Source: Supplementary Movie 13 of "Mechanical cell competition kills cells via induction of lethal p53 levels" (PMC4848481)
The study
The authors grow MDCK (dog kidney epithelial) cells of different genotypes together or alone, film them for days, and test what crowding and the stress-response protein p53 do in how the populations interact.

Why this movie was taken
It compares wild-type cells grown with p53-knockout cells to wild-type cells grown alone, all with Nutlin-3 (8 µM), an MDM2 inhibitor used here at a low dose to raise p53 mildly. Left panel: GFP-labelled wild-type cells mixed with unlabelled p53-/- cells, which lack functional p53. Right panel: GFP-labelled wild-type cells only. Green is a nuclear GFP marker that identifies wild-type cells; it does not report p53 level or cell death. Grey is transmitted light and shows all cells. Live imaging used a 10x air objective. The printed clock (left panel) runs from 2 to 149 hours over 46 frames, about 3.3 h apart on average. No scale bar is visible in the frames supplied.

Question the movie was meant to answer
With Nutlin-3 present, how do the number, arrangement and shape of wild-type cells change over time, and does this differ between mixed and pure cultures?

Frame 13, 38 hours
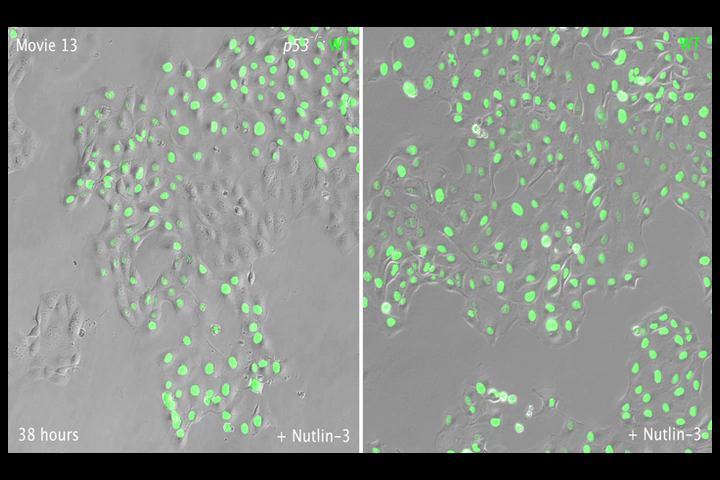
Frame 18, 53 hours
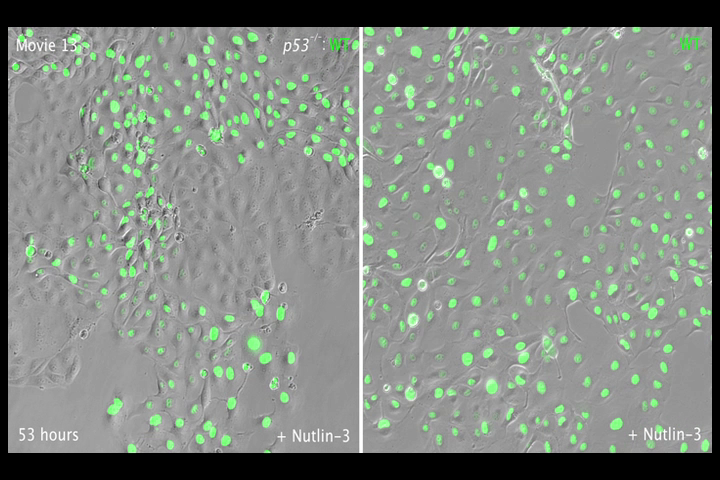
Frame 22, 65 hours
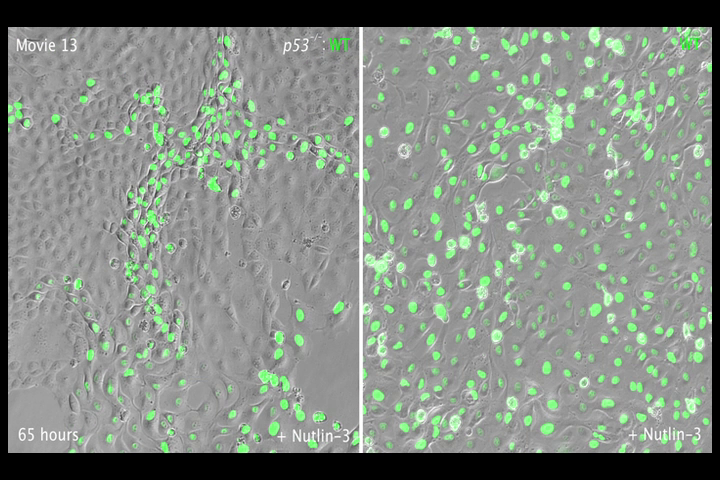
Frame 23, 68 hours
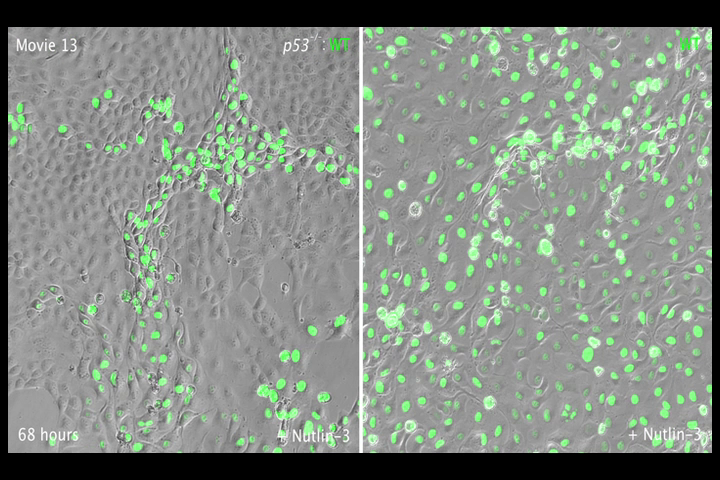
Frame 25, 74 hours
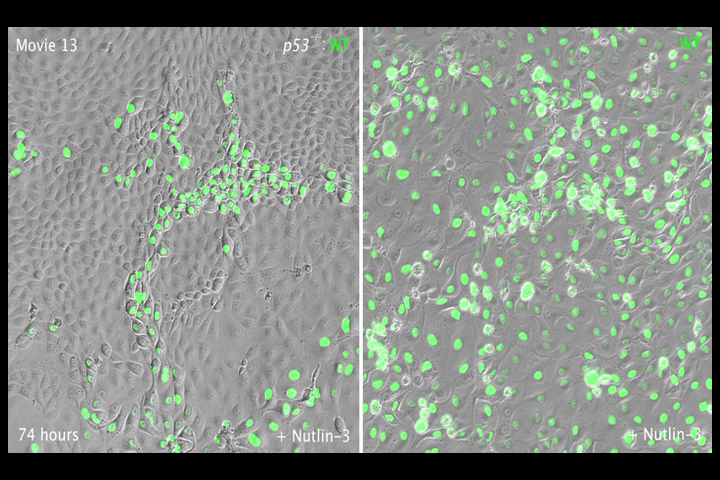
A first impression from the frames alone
Wild-type cells advance as an outward-moving front while free space lasts, and compact only once enclosed. Seen: from about 23 to 50 hours the wild-type strip touches a p53-/- patch yet moves into bare substrate without obvious loss. At 53-65 hours, when a second p53-/- front closes its far side, the strip narrows and its nuclei crowd. Wild-type cells still facing bare substrate stay flat with large, bright nuclei until about 68-74 hours, then bunch into a band as that space fills. Inference: p53-raised cells may act as leaders at a free edge and become losers when closure removes the edge, so available space, not contact alone, would set the switch. Later work on epithelial repair reported p53-raised leader cells that are cleared after closure, so this movie may show the same logic without a wound. Simple outward spreading followed by crowding is the main alternative.

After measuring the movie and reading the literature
Spreading cells get squeezed once surrounded
In one film, drug-treated normal kidney cells spread into empty space while touching p53-lacking neighbours on one side, then one strip was packed together and thinned out as those neighbours closed its far side, a rule the same paper already shows for another kind of loser cell.

Not testable here: whether reopening space rescues cells, p53 level, and cause of death. There is one mixed and one pure field, and the abrupt two-phase behaviour is clear in one strip of wild-type (WT) cells.

That strip is real. It touches p53-/- cells on one side and spreads away into bare substrate, its edge moving from x=83 to 18 px between 29 and 44 h while WT number doubles over 23-50 h. As p53-/- cells close its far side it recoils and packs, spacing falling from 17.5 to 12.8 px between 41-47 and 56-62 h at three of three thresholds. Lower-right cells with open substrate stay at 18-21 px. Their large, bright nuclei are a clonal trait, but bright nuclei at the edge are still more spread than bright ones inside, 23.8 against 19.7 px, beyond the small edge bias in pure culture.

Several measurements go against a clean switch. The lower-right cells stay at 19.9 px at 74-80 h, after their space closed, and pack only at 83-89 h; the top sheet crowds earlier. Pure WT cells later reach 10.8 px with no fall in number, so density alone does not predict loss. Without Nutlin a WT patch also looks narrower by 149 h.

Loss of space alone does not explain the abrupt squeeze: pure WT lose bare substrate by 56-62 h but are at 17.4 px then. Enclosure by p53-/- cells is my explanation for the compaction, about 70%.

Why the strip advances is less settled. My first comparison suggested pure WT fronts were as fast. With merging fronts excluded, mixed fronts are faster in 7, 7 and 5 of 8 overlapping windows at three thresholds, about 1.5-1.8 against 0.9 px/h. The excess lies mainly in the two groups beside p53-/- cells, not the lower clone. That suits contact-induced migration, which the paper shows for scribKD losers (Fig. 2), more than an intrinsic leader state, but colony size and field are not controlled.

The rule itself is in the source. Surrounded, not merely contacted, scribKD clones are lost, peripheral clones are less dense than surrounded ones, and the p53 case is called indistinguishable and printed in Fig. 5d. A 2022 review describes p53-high leaders cleared after wound closure. What remains is front and spacing numbers for p53-raised cells, from one field.

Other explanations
1. Contact-triggered chase and run, about 50% as a contributor to the spreading. For: with merging fronts excluded, mixed WT fronts beat pure in 7, 7 and 5 of 8 overlapping windows at 3 thresholds (start 14-35 h; median 1.5-1.8 against 0.9 px/h). By region, in windows starting 26 and 32 h the strip moves 2.2-4.3 px/h against -0.3 to 0.8 for the lower clone; the top-right sheet, beside p53-/- cells, moves 2.7-2.8 at 26 h. Against: at 8-20 h the strip is not clearly faster, and the lower clone once reaches 3.1-3.4 at 2 of 3 thresholds; pure upper-left reaches 2.5-3.4 at 32 h; pure upper-right gives 3.0-3.7 at 20 h and about 25 at 26 h (merging). Windows overlap; 1 field each; colony size differs.
2. p53-raised WT as leaders, about 20%. For: WT edges move while the 1 p53-/- island edge is static; p53 instructs leaders (review). Against: pure WT spread too, and the other p53-/- patch advances (167 to 238 px, 20-53 h). The first reader's refuter (pure islands equally fast) is NOT met on balance: my first, merging-contaminated comparison looked nearly equal, the cleaner one does not.
3. Plain spreading, then ordinary crowding, about 25%. For: pure WT spread and later crowd to 10.8 px; without Nutlin a WT patch also looks narrower by 149 h (Supplementary Fig. 8a). Against: the strip's abrupt squeeze is absent in pure WT at 56-71 h.
4. Artefact, under 5%: no repeated frames, fixed island edge, 3 of 3 thresholds agree. The large-bright-nuclei part IS clonal.

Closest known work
PMC4848481 (source, opened) is nearest: same surrounded-not-contacted rule, edge/surrounded density and loser-in-front migration, shown in scribKD; p53 case declared equivalent. Left as new: only front and spacing measurements for p53-raised WT in one field.
PMC9091983 (Pilia & Piddini 2022, opened): reviews Kozyrska et al., Science 2022 (not found in two targeted searches; not opened). p53/p21-high leaders at wound edges are cleared by competition on closure. Same logic; differs in using wounds and leaders within one sheet.
PMC8137148 (eLife 2021, passages opened): winner/scribKD MDCK from sub-confluence; loser counts peak near 60 h and then fall. Differs in genotype, no free-edge test seen in the passages read.
PMC4914932, PMC7078805 (abstracts only): active-YAP MDCK extruded depending on, or when surrounded by, normal neighbours.

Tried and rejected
Pooled front speeds: rejected as a pure-against-mixed test because merging fronts inflate pure values; replaced by the wide-gap version, which reversed my first conclusion of near-equal speeds. 'Far from WT' fronts as p53-/- speed: rejected, shading noise near 0. Island area by labelling: rejected, islands merge after 29 h. Brightness and size as edge markers: rejected, clonal. Pooled edge against interior in the mix: replaced by the bright-nuclei test. Single-cell tracking: not attempted, 3 h steps are too coarse. Lower-right bare fraction as a sharp switch time: not supported, spacing lags.

